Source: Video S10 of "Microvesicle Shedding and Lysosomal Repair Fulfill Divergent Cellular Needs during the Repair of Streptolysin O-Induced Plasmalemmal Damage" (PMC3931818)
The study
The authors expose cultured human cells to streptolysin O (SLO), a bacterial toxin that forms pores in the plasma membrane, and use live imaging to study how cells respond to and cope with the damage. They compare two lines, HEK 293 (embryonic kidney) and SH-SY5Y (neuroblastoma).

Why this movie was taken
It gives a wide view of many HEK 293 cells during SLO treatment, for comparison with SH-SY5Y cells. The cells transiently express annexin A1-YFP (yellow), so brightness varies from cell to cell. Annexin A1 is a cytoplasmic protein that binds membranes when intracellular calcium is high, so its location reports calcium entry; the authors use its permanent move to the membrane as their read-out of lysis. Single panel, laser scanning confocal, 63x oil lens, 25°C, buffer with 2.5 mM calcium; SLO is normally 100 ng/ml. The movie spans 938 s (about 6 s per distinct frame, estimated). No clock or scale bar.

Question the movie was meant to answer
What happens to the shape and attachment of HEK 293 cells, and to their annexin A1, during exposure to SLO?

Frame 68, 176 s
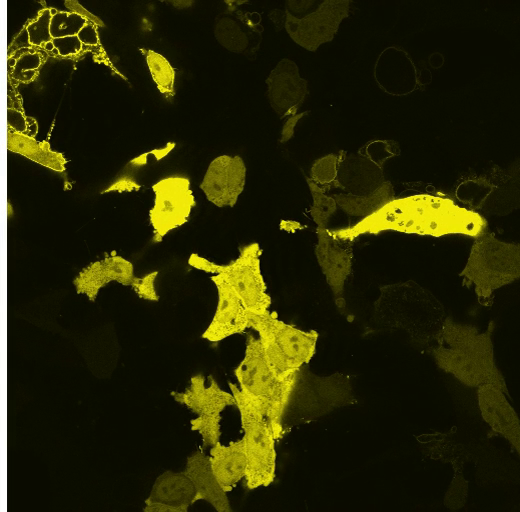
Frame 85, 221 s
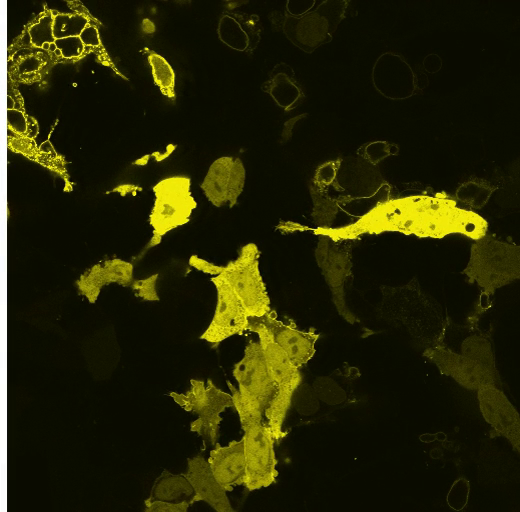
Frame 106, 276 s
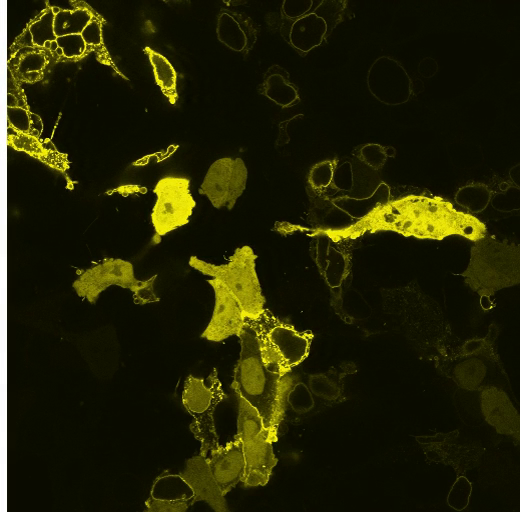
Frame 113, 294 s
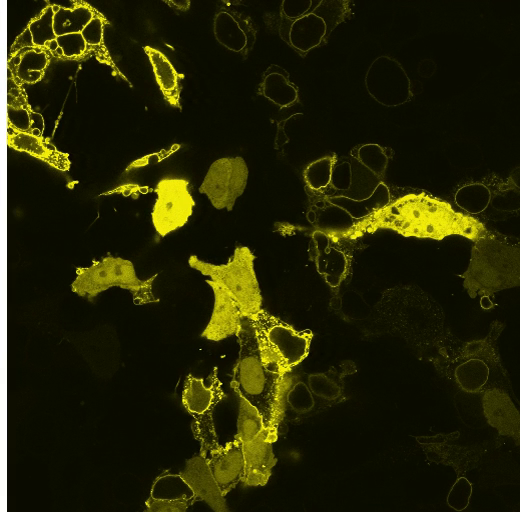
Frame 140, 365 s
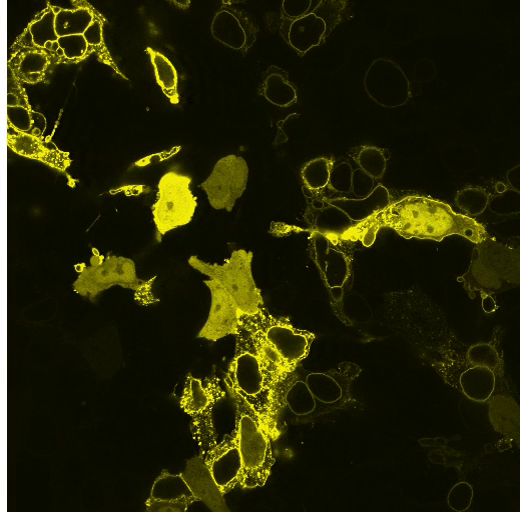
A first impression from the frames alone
Surviving cells lose cytosolic probe without visibly binding it to membranes. Frames: after the early brightening at about 50 s, the two top cells fall from near saturation to a moderate, even signal, mostly between about 160 and 447 s, with no lasting rim or granules. The dim neighbour seems to change much less over the same period. A gain change or bleaching should scale all cells alike. Knowledge: SLO pores are wide enough to pass proteins. Inference: these 'resistant' cells may have leaked annexin A1-YFP through pores at tolerable calcium, so the annexin read-out would count a perforated cell as intact. Bleaching, display clipping and focal drift are serious alternatives.

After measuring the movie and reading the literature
Surviving cells dim together; one dims more
All four surviving cells that could be measured under the pore-forming toxin lose fluorescence by broadly similar fractions, and only one of them, which is visibly shedding repair vesicles, loses clearly more, so the movie does not show hidden protein leakage from intact-looking cells.

The tests that would settle leakage (an inert second protein, an impermeant dye, a depth stack) cannot be run on this movie. The claim was that two surviving HEK cells lose annexin A1-YFP without binding it to membranes while a dim neighbour hardly changes.

All 4 of 4 measurable survivors dim. From frame 20 to 358 the left cell keeps 52%, the right cell 42%, the dim neighbour 57% and a right-edge survivor 57%. The neighbour looked stable because its loss is small in grey levels; the very bright cell looked stable because it sat at the display ceiling. Sudden brightenings at about 50, 163 and 294 s multiply unclipped cells nearly equally, as gain or laser steps would.

Part of the fade is not toxin-specific: ten cells without toxin (Video S2) keep 75-87% near 940 s, and in toxin-treated Video S1 cells dim together and most later brighten, which leakage cannot explain. Evidence against a purely technical fade: survivors here lose more than any S2 cell, and lysed cells with membrane-held probe fade unevenly, three of six boxes much less than the neighbour. A leak common to all survivors is not excluded.

Only the right cell (1 of 4) shows a clear excess. Its worst relative fall within 205 s is to 0.77 of the group, against no lower than 0.93 in 10 control cells and 0.91 in 10 S1 cells. The left cell is 0.93 by that measure, but 0.85 against the neighbour alone. The right cell is not silent: from about 276 to 510 s its edge carries annexin spots, blebs and shed fragments, and the top row of the paper's Fig 3 appears to show this same cell releasing a microvesicle. Its nuclear outline also fades and its shape changes, so a moving optical section explains the excess equally well. Shedding alone is not a sufficient account, since none of the ten tracked S1 cells fell like this.

Video S11 supplies a visible case: a damaged neuroblastoma cell's cytosol falls from 136 to 34 in about 80 s while two neighbours stay level and its nucleus lags, with annexin bound in its protrusions. The HEK cells show no such nuclear lag, although a slow leak might not.

The paper plots no probe intensity. Published work already reports cytosolic annexin depletion with membrane gain and annexin shedding after sublytic toxin. What remains new is the extra dimming of one cell, cause untested.

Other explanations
1. B's annexin is used up at the edge and in shed vesicles, perhaps with some leak before resealing (about 45% for B's excess). For: timing; the source's Fig 3 top row appears to be this same cell releasing a microvesicle (my match by shape and neighbours); in S11 a damaged cell with annexin on its protrusions falls from 136 to 34 in cytosol while two neighbours stay level (d 46 to 49, e 46 to 49). Against: B's spots are small, binding and leak cannot be separated, and 0 of 10 tracked cells in S1, the authors' shedding movie, show such a fall.
2. B thins or moves in depth (about 45%). For: nucleolus and nuclear outline fade from about frame 150, shape changes, B/D partly recovers to about 1.6. Against: fall is even across the cell; no depth stack.
3. Silent leak in both A and B (about 8%). For: even fall; A/D dips to 0.85; SLO pores pass proteins. Against: B is not silent; A stays within the spread by the group-median measure; A, B and D fall alike after 447 s.
4. Leak shared by all survivors (under 10%): untestable here.
5. Clipping: real for E, not for A after frame 20 (0% of pixels at or above 240).

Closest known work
Nearest: PMC3931818 (source, opened): same cells and probe, survivors shedding annexin-rich vesicles, apparently including cell B (Fig 3). Left as new: only the size and timing of B's dimming (one cell).
PMC12847973 (opened, keyword passages): half-times of cytosolic annexin A2/A6 depletion and membrane accumulation after SLO (about 7 and 8 min), without TO-PRO3 accumulation; there the loss is matched by membrane binding.
PMC11398502 (opened, keyword passages): sublytic SLO raises vesicular annexin A2 secretion about 20-40-fold; a shedding route for loss from survivors, in other cells.
PMC9806799 (opened, keyword passages): SLO pores admit proteins as large as antibodies and cells reseal; no annexin read-out.
PMC8926344 and PMC13351264 seen as abstracts only. Nothing found on cells scored intact by annexin while silently losing it; the group's 2009 calcium-switch paper (cited) was not read.

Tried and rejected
Whole-cell integrated intensity of A+B: mask merges or loses the upper process (area jumps 1745 to 2350), so its larger apparent fall (about 0.34 of frame ~29 at the end, D about 0.57) is not used, though it points the other way from 'proportional'. Automatic tracking merged A and B in S10 and failed on faint or damaged cells (S2 h, k, l, n; S11 a, b); S11 was remeasured with fixed boxes, where b and f lose position late, leaving c, d, e and g. E rejected as clipped. Lysed cells as bleaching reference: too uneven for a firm correction. S8 in fixed boxes: top cell 177 to 97, lower cell 186 to 79, left cell 223 to 27; mostly a shared early fall, late left-cell values probably reflect movement out of the box.

